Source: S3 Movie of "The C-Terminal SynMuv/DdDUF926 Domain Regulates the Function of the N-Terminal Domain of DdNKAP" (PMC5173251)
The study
The authors characterise DdNKAP, a nuclear SR protein that binds RNA, by expressing GFP fusions of the full-length protein or of parts of it in the wild-type strain AX2 and examining growth, development and cell movement.

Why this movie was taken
It is one of three chemotaxis movies (AX2, GFP-DdNKAP, GFP-DdN-NKAP). This one shows AX2 cells expressing GFP-DdN-NKAP, the N-terminal part (amino acids 1-400) without the C-terminal DUF926 domain. Cells were starved in shaken phosphate buffer (about 6 h for this strain), pipetted to break up clumps, diluted and placed on a glass coverslip. A glass micropipette filled with 0.1 mM cAMP, a chemoattractant, enters from the right with its tip near the centre of the field. Single panel, transmitted light, 20x objective; GFP is not shown and colours are not markers. The methods give one image every 30 s; no clock or scale bar is visible in the frames supplied.

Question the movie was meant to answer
How do these cells behave over time, in shape, movement and arrangement, when exposed to a cAMP-filled micropipette?

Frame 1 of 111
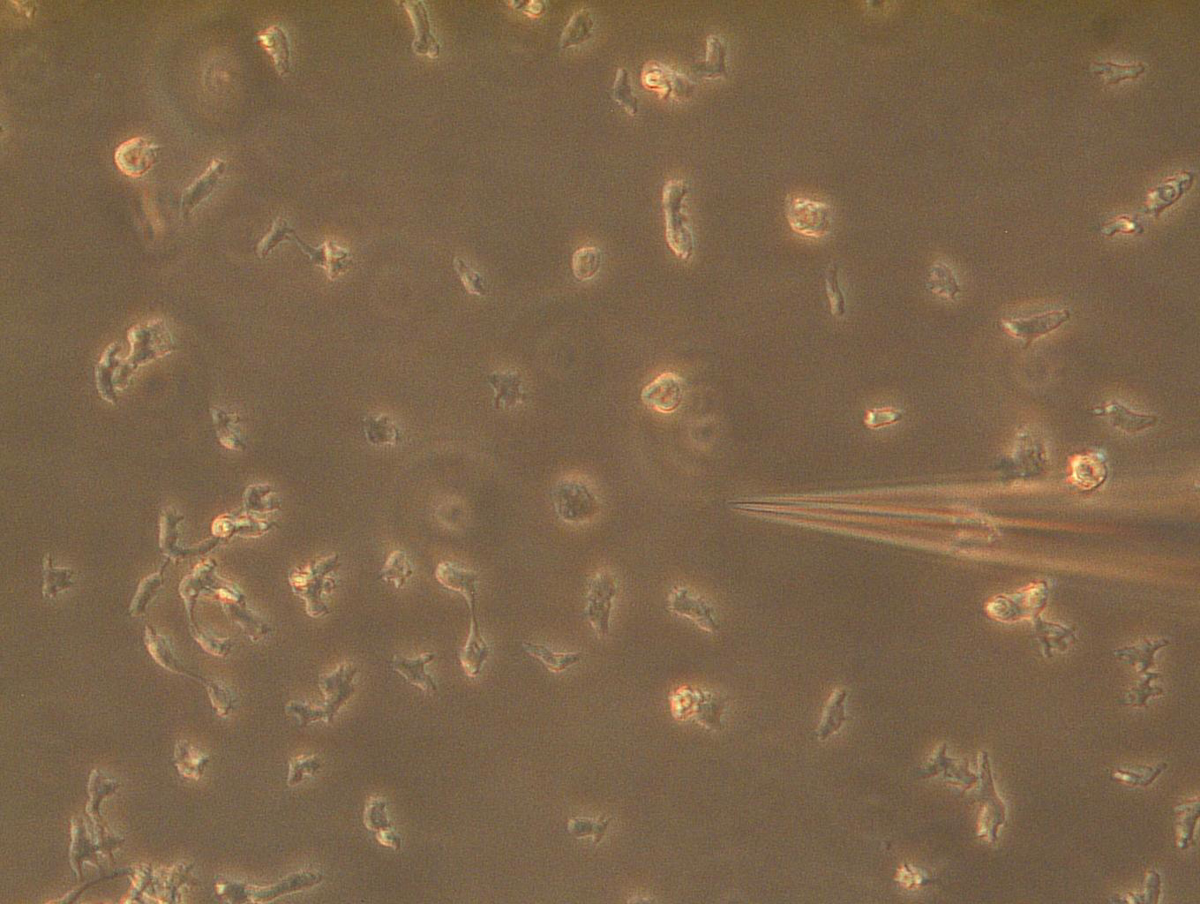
These are starved Dictyostelium amoebae, which give up feeding and prepare to aggregate by becoming sensitive to cAMP. In work on wild-type cells, the receptor cAR1 and its G protein read small differences in cAMP across the cell; Ras and PI3K signalling then favour actin assembly at the up-gradient side, while myosin II contracts the rear and suppresses side protrusions. Developed cells also make and release cAMP, relaying the signal, and adhere head to tail in streams. The micropipette supplies an artificial source, so it tests whether cells expressing DdNKAP's N-terminal part without DUF926 can polarise, steer and join up.

At this moment the population is not yet organised around the tip. Single cells and small groups lie scattered on all sides, and their long axes share no direction. Some cells are already elongated, as expected after hours of starvation, but others are compact or star-shaped with several short protrusions, so polarity is mixed. Rounded, bright cells are probably poorly attached, perhaps still settling after pipetting. Clumps persist far from the tip, and a few cell pairs remain joined by thin strands, either adhesive contacts being stretched or unfinished divisions; one frame cannot distinguish them, nor show who is moving.

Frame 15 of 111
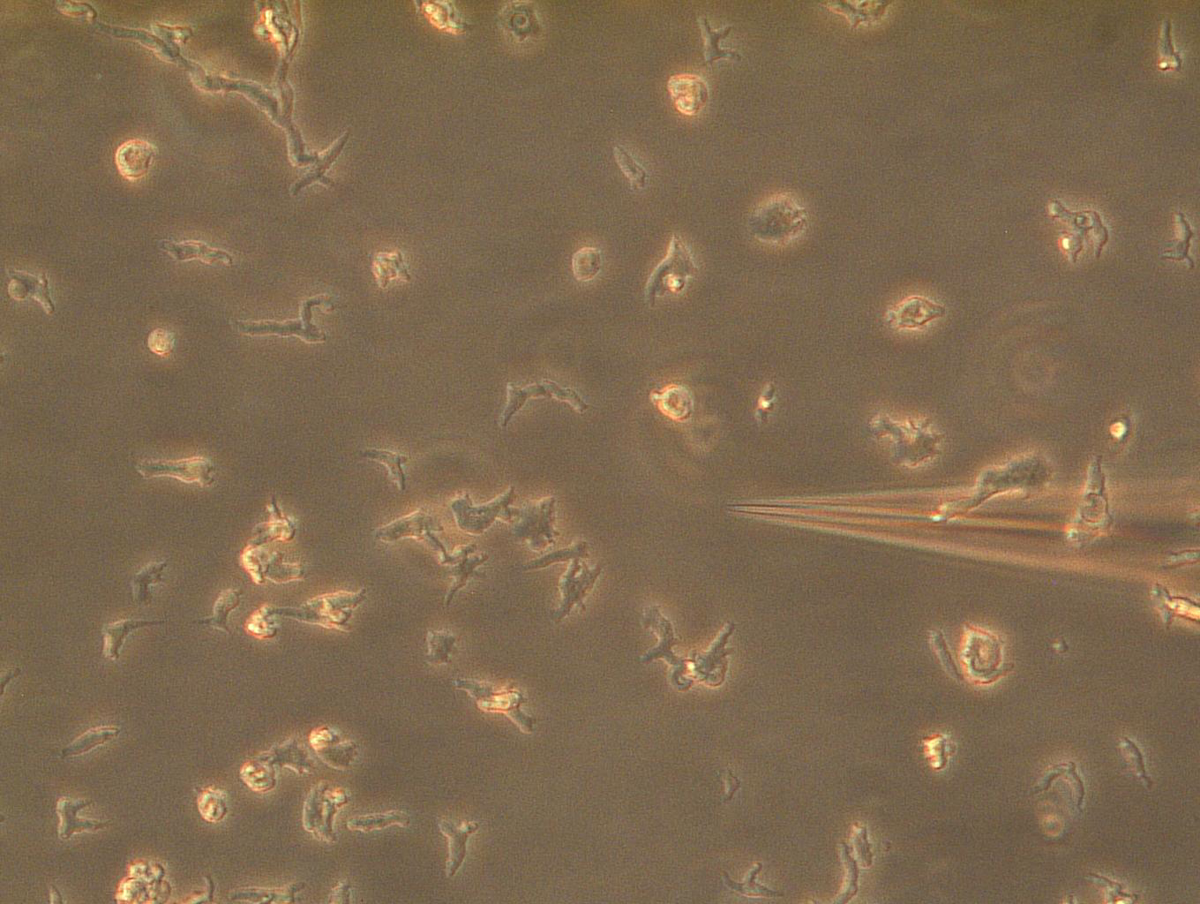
Over roughly seven minutes, the cells go from crawling mostly alone to following one another, and those facing the open end of the tip begin to move toward it. A clump there elongates and advances toward the pipette, meeting neighbours to form a loose group just short of the tip. Farther away, a head-to-tail stream enters the field, merges with a second file and pushes inward. Such files probably reflect cAMP relay plus adhesion, so the truncated protein has not abolished streaming.

The response is partial: no cells have gathered at the tip, cells around the pipette shaft remain differently oriented, and several rounded cells barely move, probably from weak attachment or polarity. Cell-made cAMP could also be guiding the files.

Contacts stretch and re-form. Two strand-linked pairs separate early; a third stays linked for about two and a half minutes, and its cells soon touch again. Two cells, probably this same pair, then form the tail of a chain: the rear one stays put while the other moves on, drawing their contact into a tether now almost too thin to see. A contact that was remade and then stretched favours adhesion for this later strand, without settling the origin of the first ones.

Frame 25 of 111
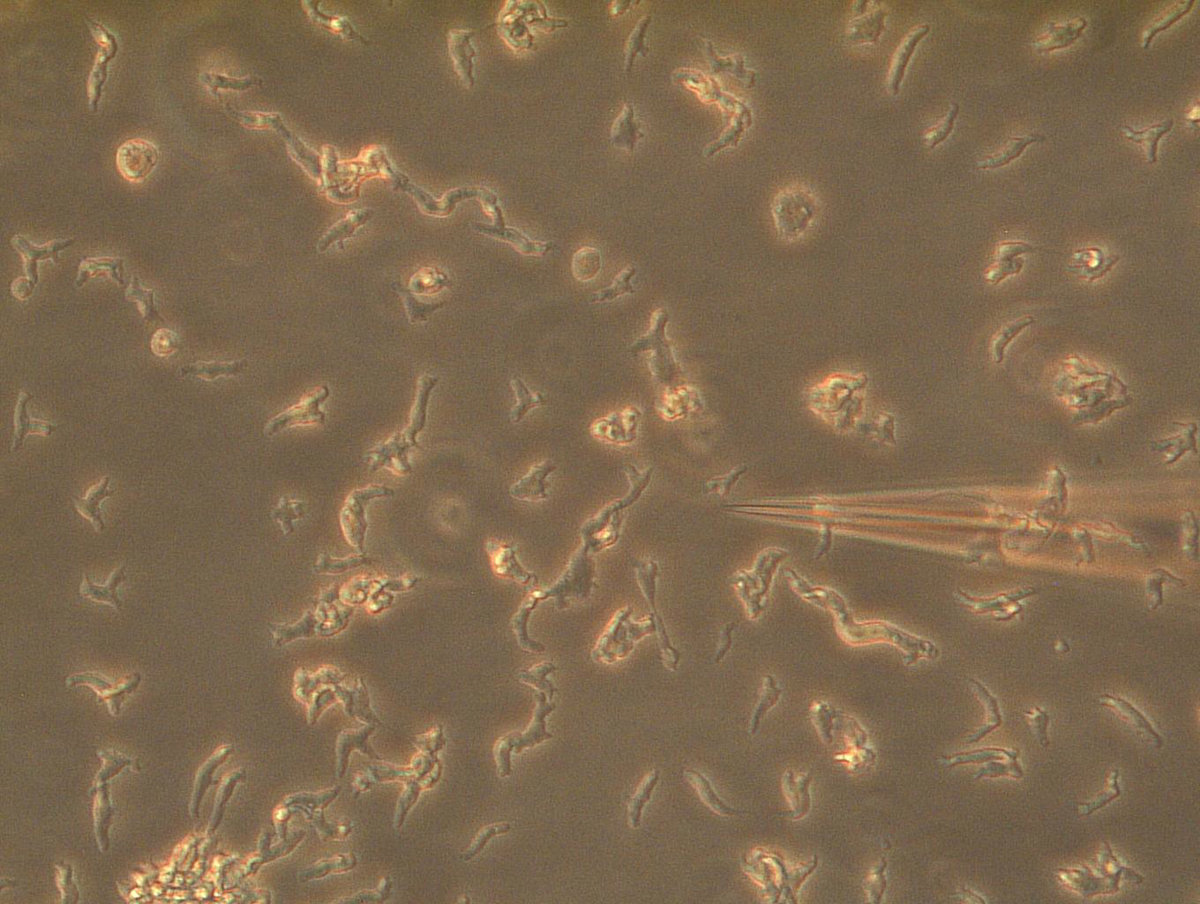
The cells' response to the pipette is becoming directional: over about five minutes, small groups lengthen into files whose leading ends point toward the tip from several sides. The loose group just short of it narrows into a stream, and a compact clump beside the shaft opens into a file that advances tipward. The merged stream farther out turns inward too, its head covering roughly four cell lengths. Convergence from separate directions favours the pipette's cAMP as a guide, so cells with the truncated protein can evidently steer collectively. Followers probably track cAMP from the cells ahead while adhesion holds the file together.

The tip is not the only organiser. Clumps link into a branching chain beside a large aggregate growing at the field's edge, and other groups compact above the shaft, perhaps around their own cAMP. Hardly any cells have reached the tip, many singles remain unaligned, and a few rounded cells have not moved.

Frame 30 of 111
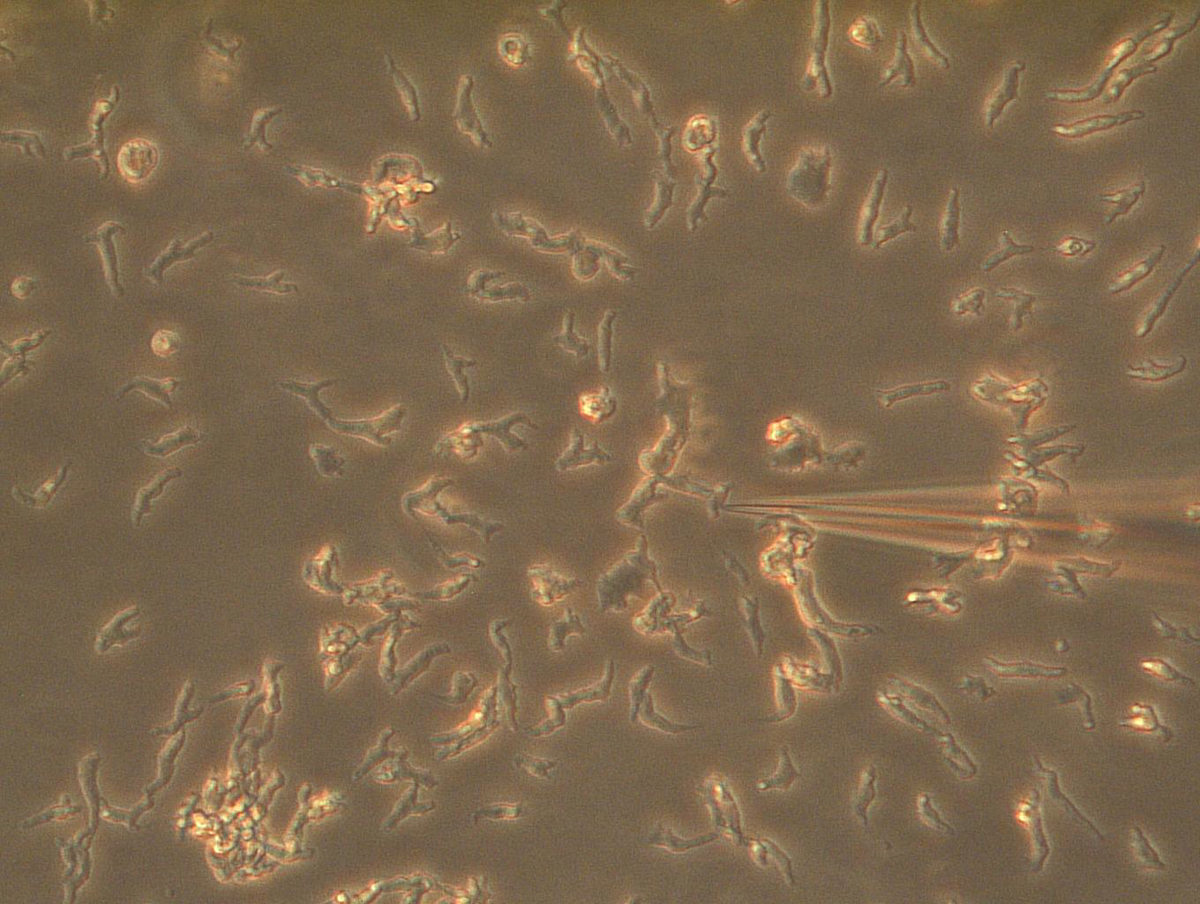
The pipette becomes an aggregation point as the first cell reaches its mouth and files link up behind it. Over about two and a half minutes, a single cell just beside the tip crawls to the opening and stays there, as expected where the gradient peaks. The stream on the open side joins the neighbouring group, and one of its cells then stretches to touch the cell at the tip. Below, the group and file fuse head-on, their front compacts under the shaft just behind the tip, and another clump joins the rear. Adhesion probably stabilises such meetings, while cAMP from the cells ahead may recruit followers.

Recruitment also reaches farther out: files enter from the far side pointing inward, and a file leaves the large aggregate tipward. The merged stream farther out on the open side breaks, its front advancing while its centre stays clumped. The branching chain beside the large aggregate also splits, its foremost cells continuing inward next to the file from the aggregate. Yet the aggregate itself moves into the field with cell files projecting from it, and other cells gather along the shaft, so competing local signals probably persist.

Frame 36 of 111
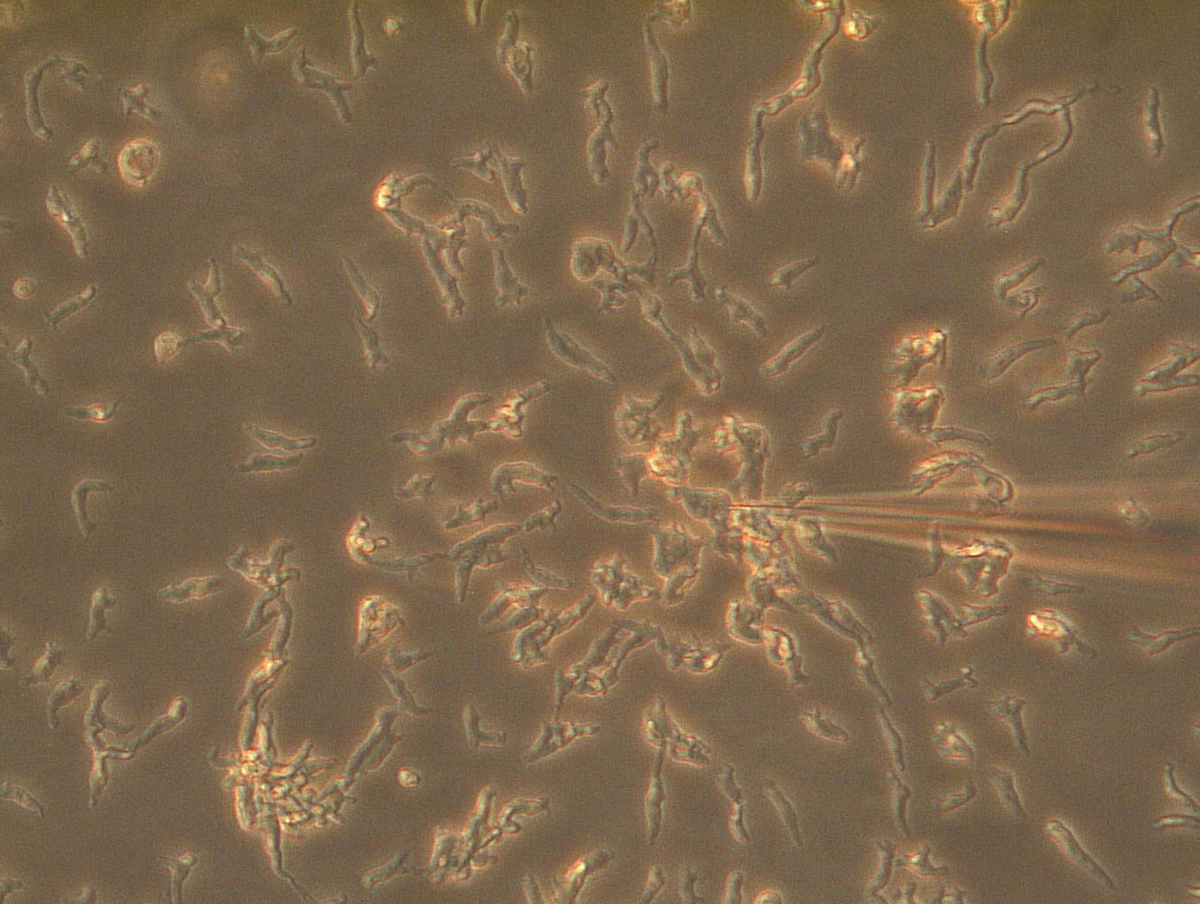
The pipette tip now holds a multicellular aggregate, and it builds mainly by capturing groups that have already formed. Over about three minutes, the stream on the open side shortens against the mouth and joins the group under the shaft, while the clump just above the shaft extends down to meet them. Cells then pack around the opening, where cAMP should be highest, and adhesion probably holds them there.

Recruitment continues behind this front. Below the tip, cells line up into a long single file running back from the mound, and on the opposite side thin chains advance inward. One is a hairpin: two leading ends head inward while their tails stay joined, which fits adhesion combined with independent steering at each front.

The large aggregate loosens and sends out a thick file, but this runs past the tip's direction and branches at its end, so it is not simply captured. Clumps beside the shaft also persist, and some distant cells remain unaligned or rounded, so local cues or uneven responsiveness probably still matter.

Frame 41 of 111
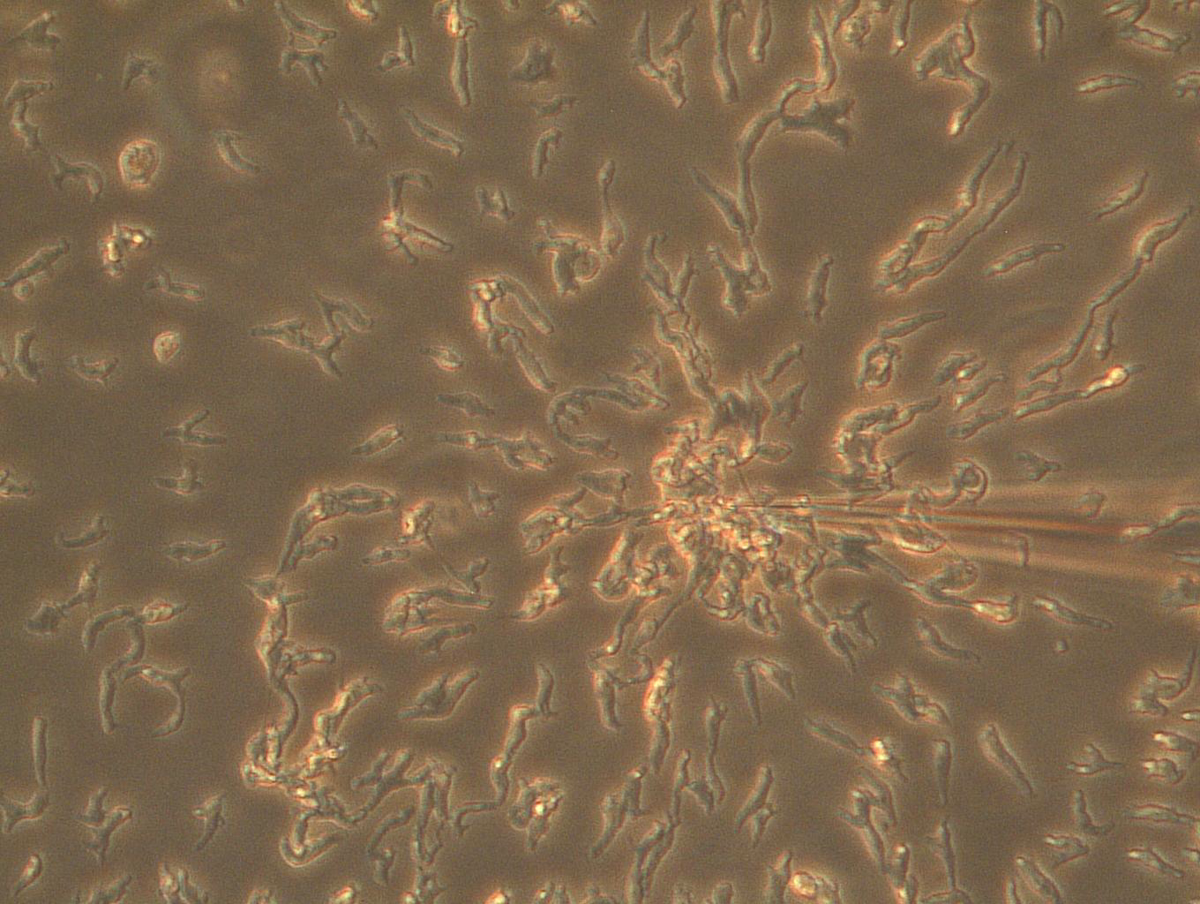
The tip aggregate now acts as the dominant centre, with cells from nearly every side drawn into a radial pattern around it. Over about two and a half minutes, the groups around the opening merge into a compact mound, probably held by adhesion, while short files and elongated cells point inward. The single file below shortens as its front cells join the mound and its rear breaks up.

Rival groups also yield. Clumps beside the shaft open into files leading tipward, and a long chain advances from farther out on that side. The large aggregate unravels further, and the head of its thick file bends toward the tip, so my earlier reading that it was escaping capture was premature. The hairpin's tails separate while its fronts converge, supporting independent steering within adhesive contacts.

The pipette's gradient, probably reinforced by cAMP relay, now seems to outweigh local cues. Many distant cells on the open side remain unaligned, and a large rounded cell has not moved.

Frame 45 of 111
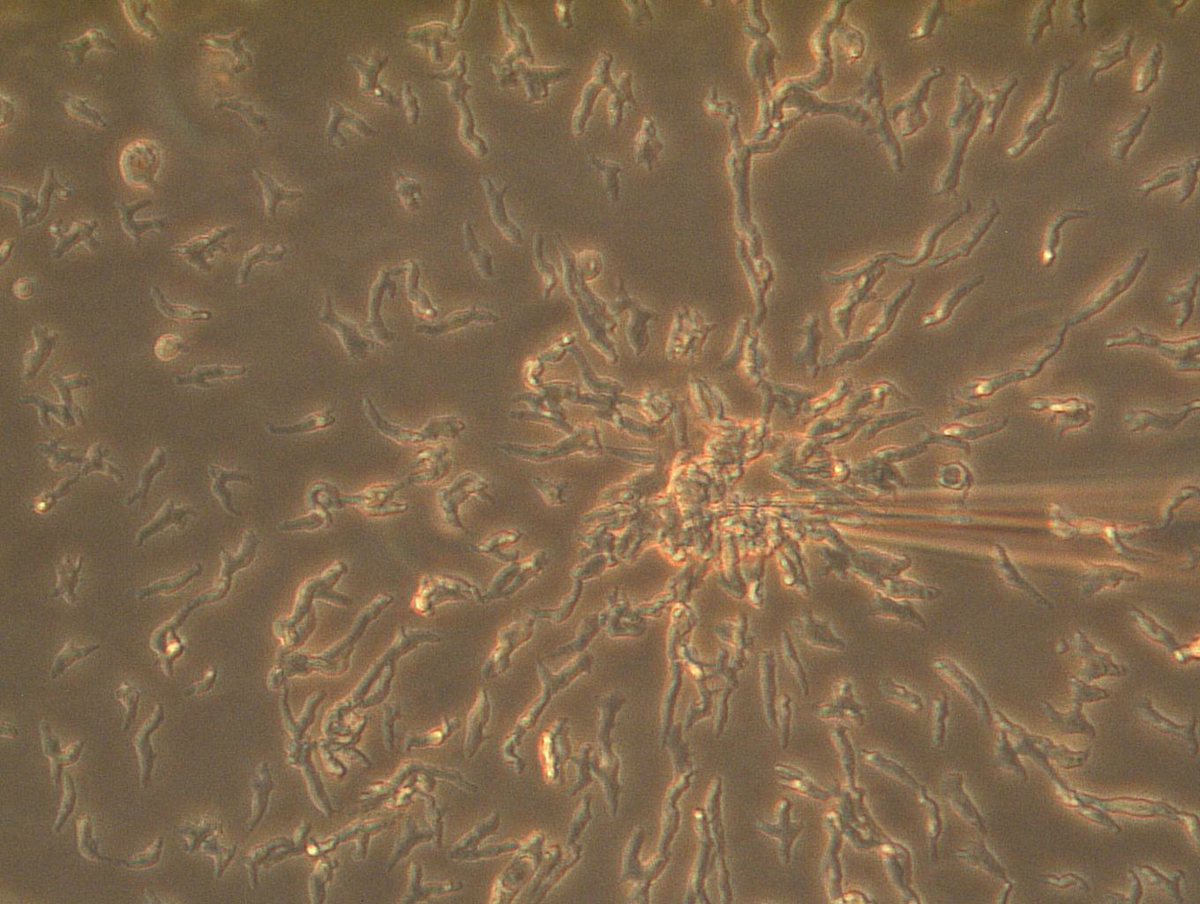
The tip aggregate is moving from capturing loose groups to being fed by streams, as files join end to end and connect to the mound. Over about two minutes, the long chain from above straightens and its leading cells reach the mound's edge, while its rear stays tied to a branched group. Below, short files link into longer ones that touch the mound, and a branching file enters from the far side of the shaft, its head pointing tipward. Head-to-tail adhesion plus cAMP released by cells ahead probably lets distant cells be recruited.

The large aggregate has largely dispersed: its thick file breaks, the front continues inward, and the remaining cells form roughly parallel files facing the tip. Separate pieces still steer, so breakage does not erase polarity.

Elongated cells now ring the mound like spokes, perhaps because arrivals outpace packing. Many distant cells on the open side remain unaligned, and two rounded cells there have not moved, so responsiveness or signal reach is still uneven.

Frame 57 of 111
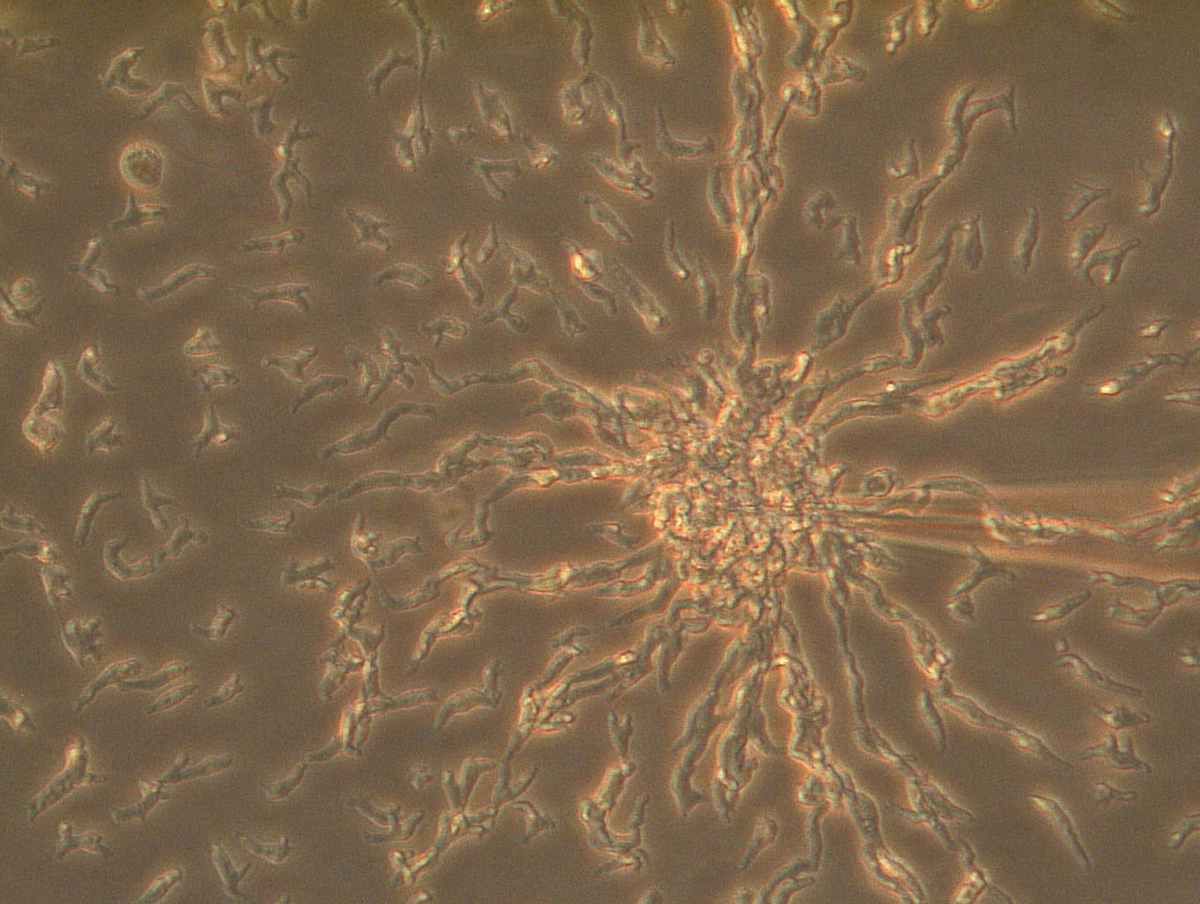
The cells have passed from mound building into sustained streaming: over about six minutes, scattered files consolidate into fewer, longer streams that feed the aggregate from all sides. A separate clump first forms beside the shaft, then fuses with the mound, and many of the spoke-like cells are packed in, supporting the idea that arrivals had temporarily outpaced packing. Packed cells now look compact, while those in streams stay elongated. The stream from above loses its connection when its front enters the mound, then followers close the gap and it thickens to several cells across.

Nearly empty gaps open between streams. The pipette alone should give a smooth gradient drawing cells evenly inward, so this clustering favours cell-made cAMP and adhesion pulling neighbours sideways into shared paths, though neither is measured here. The truncated protein evidently permits this cooperation.

Recruitment also extends farther on the open side, where streams now reach the mound. The outermost cells there remain poorly aligned, and the large rounded cell still has not moved.

